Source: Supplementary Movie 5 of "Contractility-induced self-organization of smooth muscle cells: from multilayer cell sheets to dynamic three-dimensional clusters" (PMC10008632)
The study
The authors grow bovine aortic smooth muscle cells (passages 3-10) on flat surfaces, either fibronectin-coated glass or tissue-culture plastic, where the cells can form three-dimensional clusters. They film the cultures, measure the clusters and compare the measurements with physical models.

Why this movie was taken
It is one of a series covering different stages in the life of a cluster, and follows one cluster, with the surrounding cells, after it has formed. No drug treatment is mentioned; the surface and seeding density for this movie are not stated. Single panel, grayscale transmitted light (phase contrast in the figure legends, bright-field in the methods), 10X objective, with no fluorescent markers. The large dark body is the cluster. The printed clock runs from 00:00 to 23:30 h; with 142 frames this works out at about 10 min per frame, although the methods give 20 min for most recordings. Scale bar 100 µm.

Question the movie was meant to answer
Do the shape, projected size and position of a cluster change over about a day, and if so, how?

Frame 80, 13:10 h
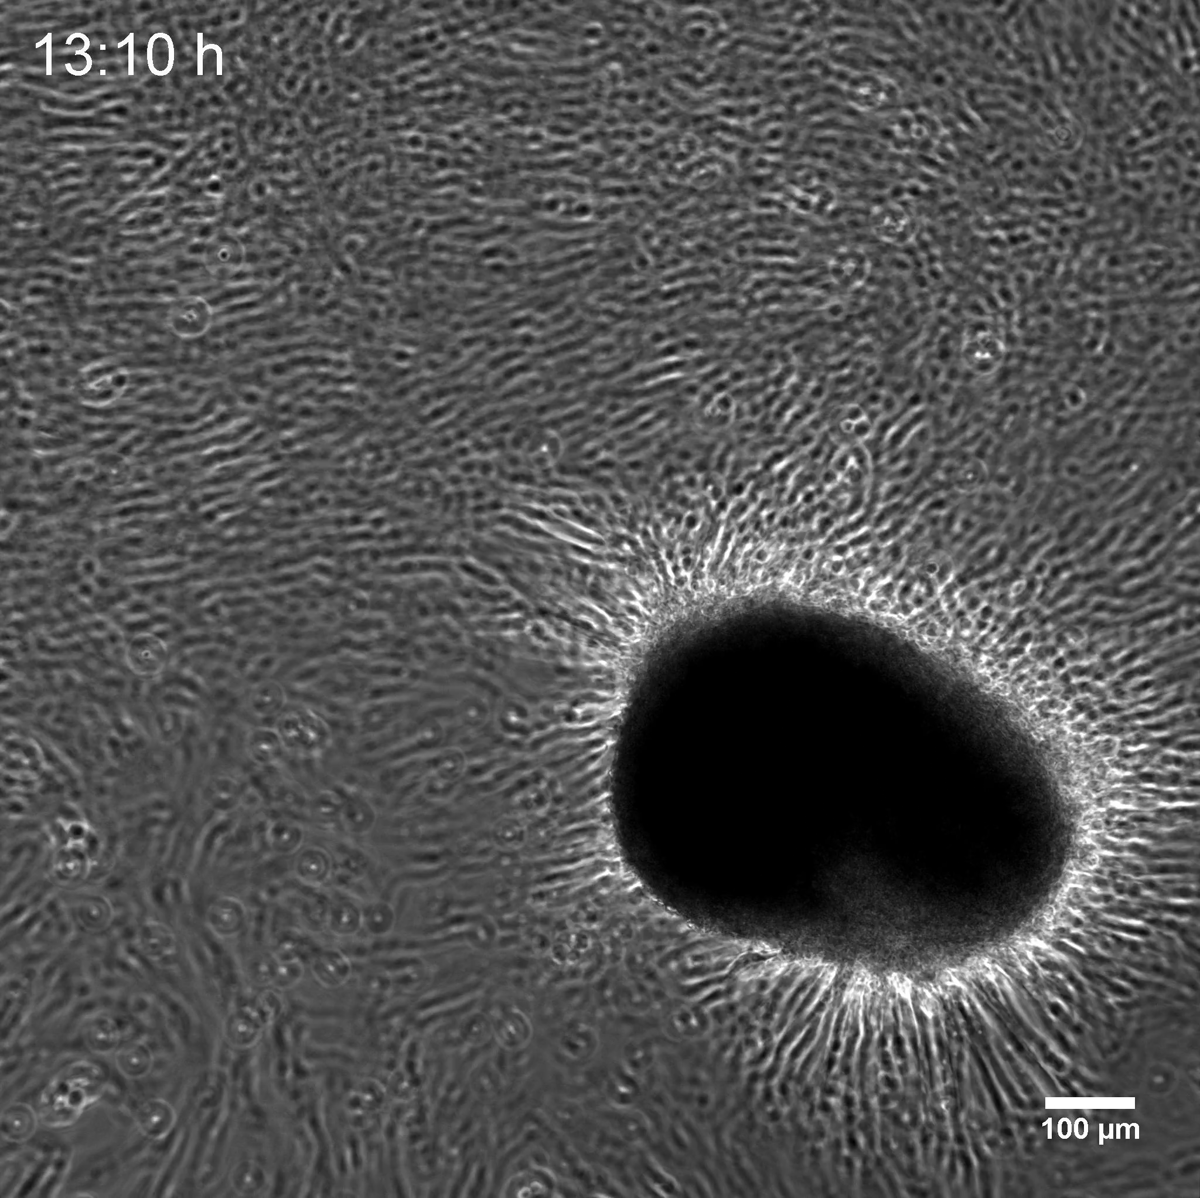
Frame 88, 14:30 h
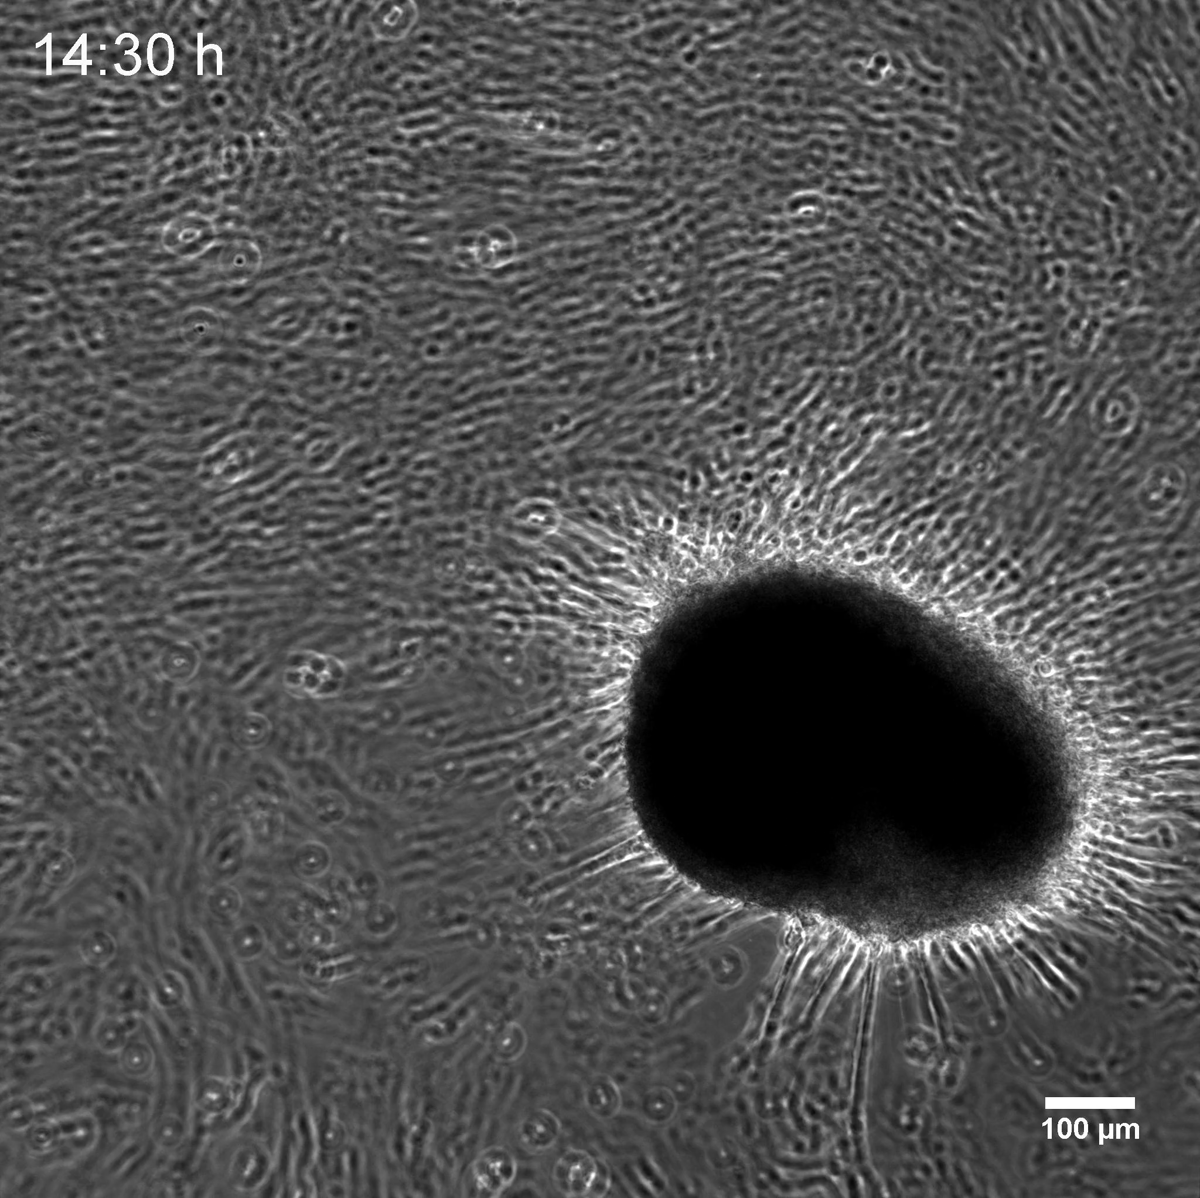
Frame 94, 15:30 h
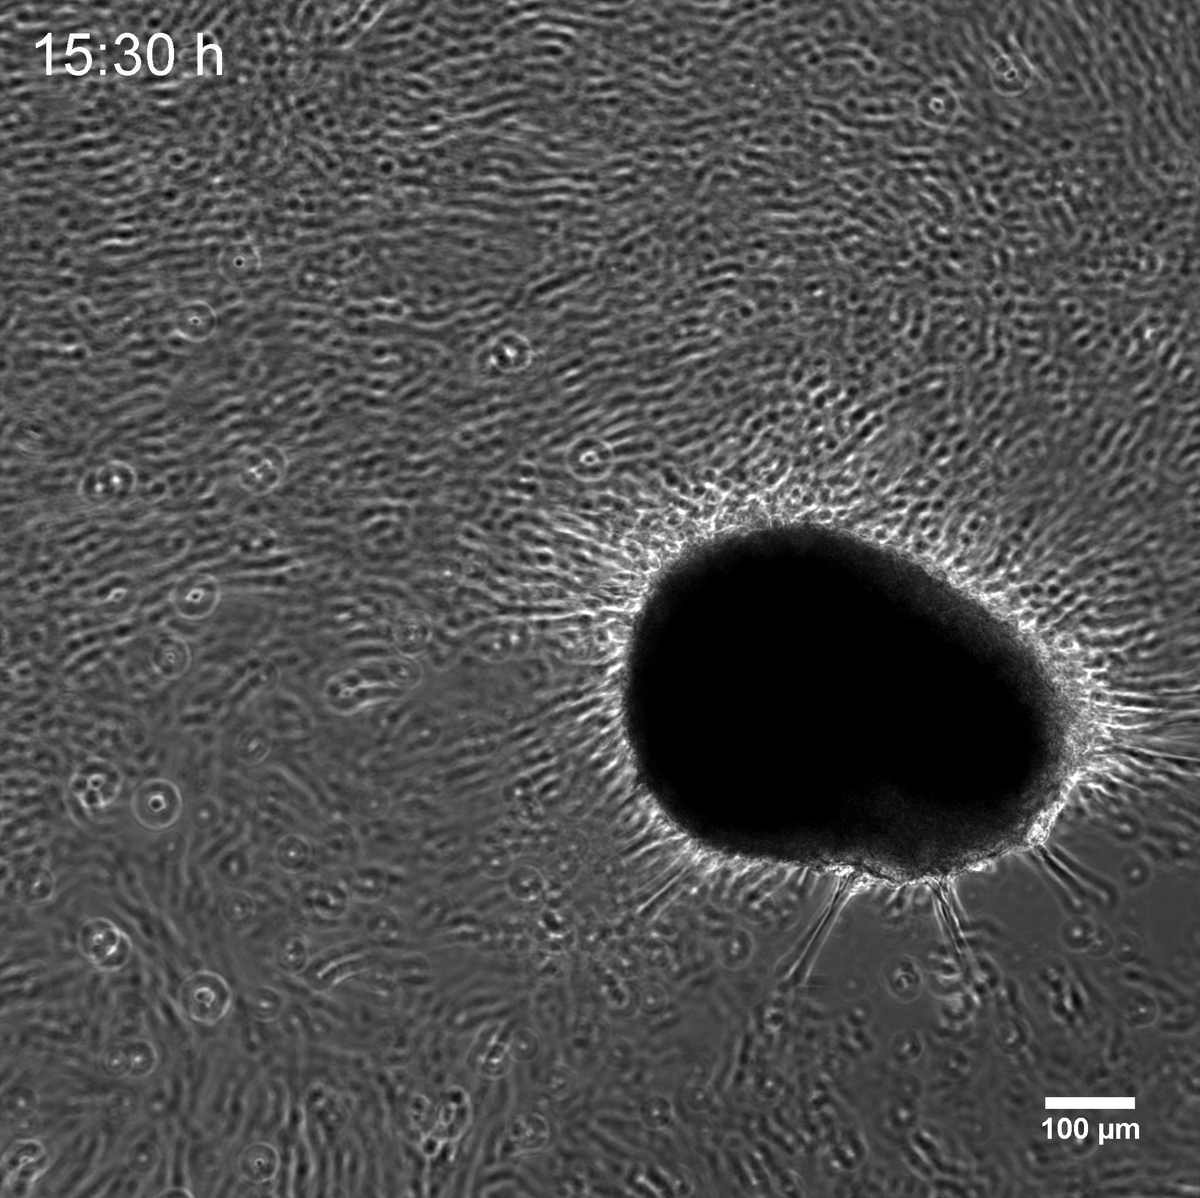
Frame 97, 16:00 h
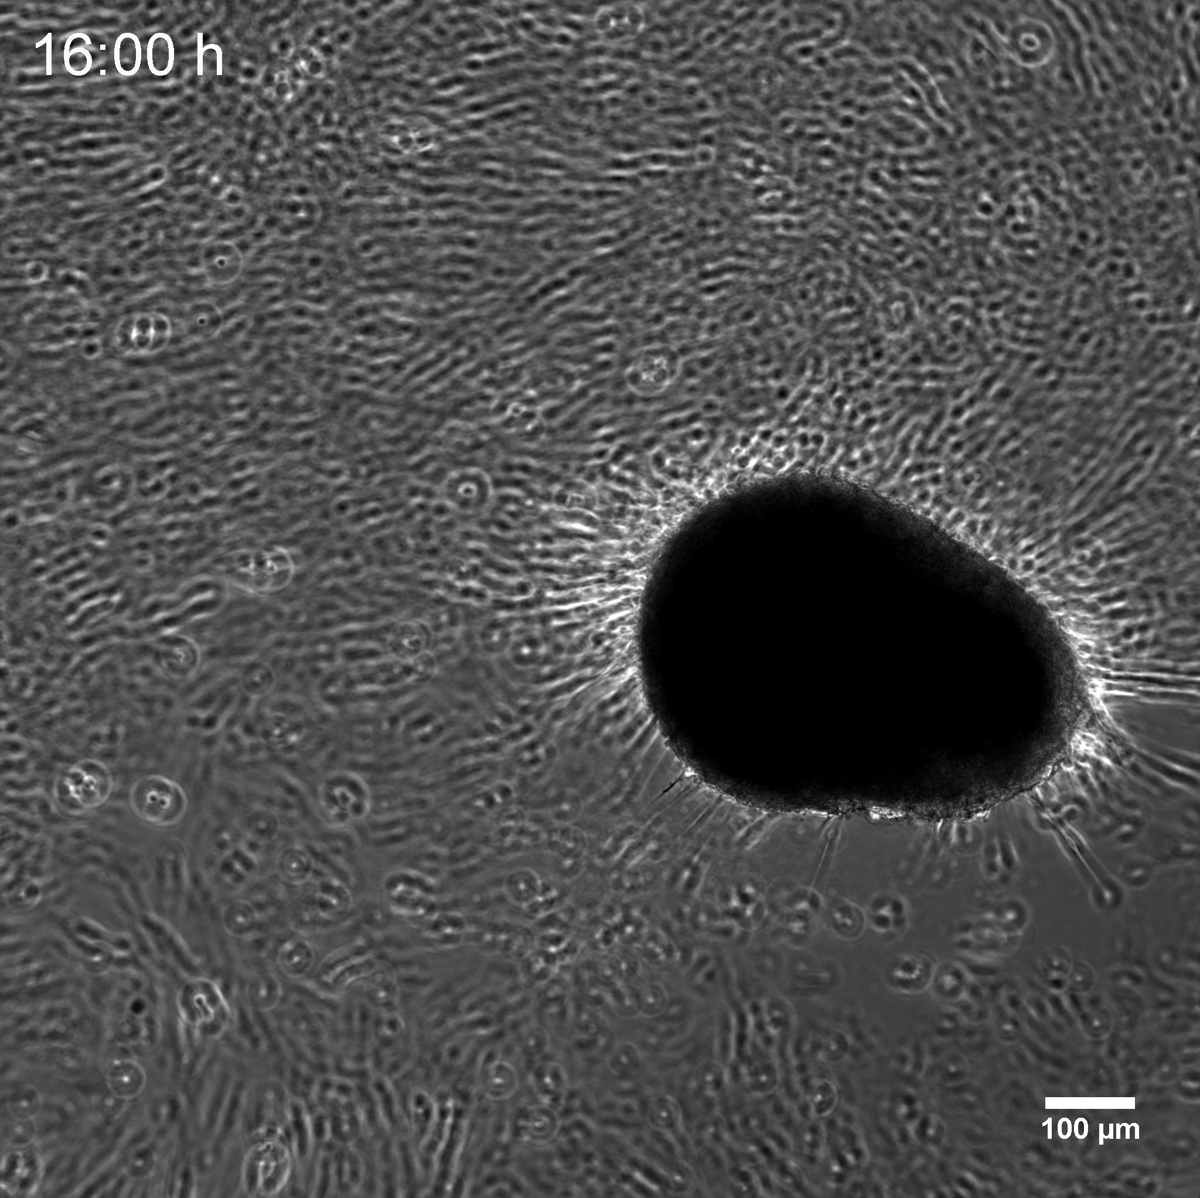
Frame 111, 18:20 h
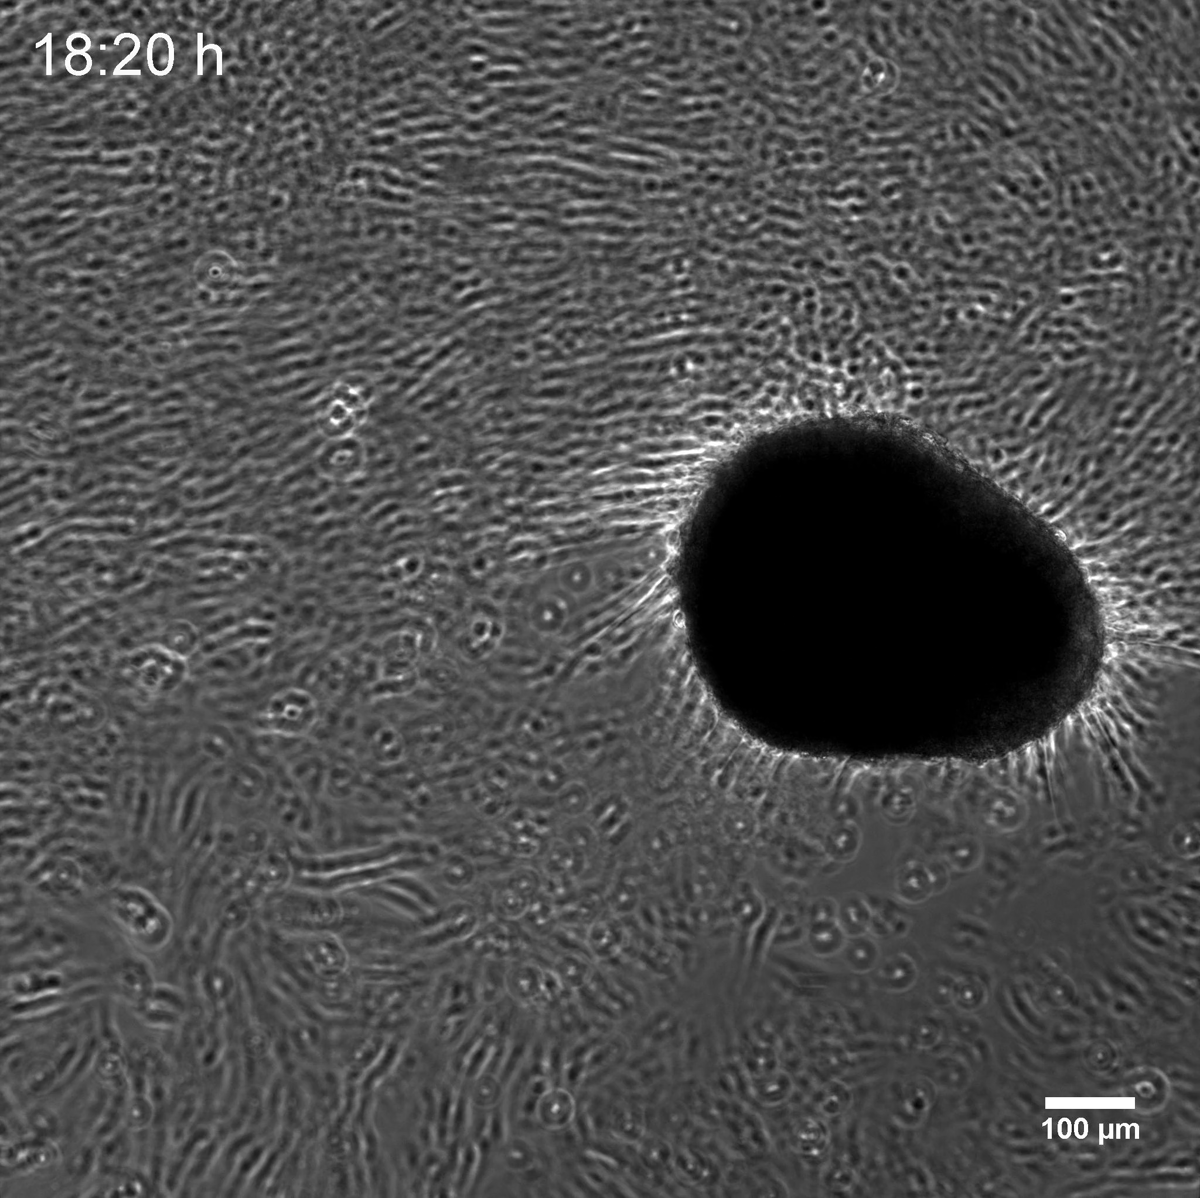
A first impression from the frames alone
Strands fail in sequence while the cluster accelerates, like a cascade of load transfer. Frames show: the dense fan is reduced to a few long straight strands by 14:30 h and two bundles by 15:30 h, with only short threads left at 16:00 h. The fastest step (about 165 µm/h in the notes) falls near the last long release, after which the body slows. A smaller burst near 18:50 h accompanies loss of trailing threads. Inference: each release raises load on the survivors, giving stick-slip motion of a multicellular body. In other systems, clustered adhesion bonds under shared load fail in this accelerating way; here the units are whole cells.

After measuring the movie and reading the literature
Muscle-cell cluster lurches as its trailing anchors tear
A ball of muscle cells drifting across a culture dish sped up roughly tenfold for about an hour while anchoring cells on its trailing side peeled off from the outside inwards, then slowed; whether each break overloads the next anchor could not be tested, and the speeding-up began before the nearer anchors failed.

The decisive tests could not be run: nothing here measures force, and ten-minute frames cannot show one release loading the next. The timing tests that could be run do not support a cascade.

What is seen is a cluster of bovine smooth muscle cells, ringed by elongated anchoring cells, that lurches three times. In the main lurch its centroid goes from 12 µm/h around 11 h to roughly 19-45 µm/h from 12:30 to 15:00 h, peaks at 170 µm/h at 15:50 h and is back to 33 µm/h by 16:30 h. The background stays still.

The trailing fan fails meanwhile. A 230 µm strand present until 14:40 h is gone ten minutes later; two long bundles remain at 15:30 h, one at 15:40 h, a stub at 15:50 h. Across the flank, loss runs from far tips inward: half-loss at frames 84, 85, 89, 93 and 96 from outermost to innermost band. Close-in counts hold near twenty until frame 95 while counts at 75-100 µm fall to ten. This is peeling and shortening as much as snapping, and some late threads are newly drawn out.

In favour of load transfer, fractional fan loss climbs to 0.3-0.5 per ten minutes. Against it, speed had already risen two- to threefold while strands within 130 µm held and the next band out strengthened; loss does not predict acceleration, and neither smaller burst shows lag structure. The leading fan is mixed: its outer part weakens, its inner part brightens, so recoil is inferred. 'Stick-slip' overstates three irregular lurches from different flanks.

Motion away from a thinning flank holds in four of four bursts in two clusters, the fourth being Movie 9, which reached 133 µm/h. There, however, the peak precedes loss of the last long strand. Of three other movies, one repeats it. Movie 6 has a partial tear and only about 16 µm/h; Movie 4 tears off its tail with no resolvable burst.

The paper already plots these bursts: Fig. S5a is this cluster, matching my 20-minute peaks and mean. It says peripheral cells tear off progressively until the last bundle goes and describes acceleration, tearing and slowing for sheet holes. It does not tie the spikes to strand loss in what I read; several figures stayed unopened. Eight searches found no direct precedent. I judge this a new, modest case of known contractile tear-off.

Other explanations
1. Load-sharing cascade, each release overloading survivors (about 20%; could act within the best explanation). For: fractional loss reaches 0.3-0.5 per 10 min as the signal falls; loss leads speed by 2-4 frames in the main burst (r 0.52-0.65). Against: speed rises first; r at lag 0 is 0.19; 22 points share a trend; loss does not predict acceleration (r <= 0.27); bursts 1 and 3 show no lag structure, 0 of 2. Rising loss is equally expected if a body pulled faster stretches strands past a limit. Strands shorten from the tips, so number alone is not a clean variable.
2. True stick-slip, with re-anchoring and repeated reloading at one front (about 10%). For: three bursts. Against: irregular, 1 upward and 2 rightward, from different flanks.
3. Growing forward pull with passive trailing failure that adds little (about 20%). For: early ramp. Against: outer leading fan signal falls during the burst.
4. Stage drift, splicing or focus (under 2%): background still.
5. Rounding-up shifting the centroid (under 5%): over frames 91-97 the whole outline moves, top edge up 80 px and bottom edge up 92 px.

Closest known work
PMC10008632 (source; the only paper opened: text passages, supplement, figures): same cluster, same velocity spikes, progressive tear-off, and the accelerate-tear-slow sequence for sheet holes. Left as new: distance-resolved inward loss of the trailing fan, its timing against this cluster's S5a spikes, and the early ramp before close strands fail.
Abstracts only, not opened: PMC9033785 (loading generally weakens adhesions; molecular self-stabilisation mechanism); PMC5098996 (model of ligand-receptor bond clusters under tensile load; molecular, not whole cells); PMC11285874 (motion and flow of adherent aggregates; spreading, not tear-off).
From memory, leads not tested: stick-slip tail release in single fibroblasts, and spontaneously moving aggregates. Eight searches returned no paper on a cluster lurching as whole-cell anchors fail; the search covers titles and abstracts only.

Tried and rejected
Lag correlation of loss against speed: positive only at later lags in the main burst, trend-dominated, weak for acceleration and absent in bursts 1 and 3; not used as proof. Strand number as sole measure: rejected because strands shorten from the tips, so counts at 30 µm hold while those at 75 and 100 µm fall. Spikes in Movies 4 and 6: mask change and mostly stage shift. Drift and repeated frames: excluded. Last-strand-at-peak as a general rule: dropped, because Movie 9 peaks with a long strand still attached. Scale-bar area was masked in the energy measure but may touch peak counts. Other movies assumed the same pixel size; scale bars 88-89 px.

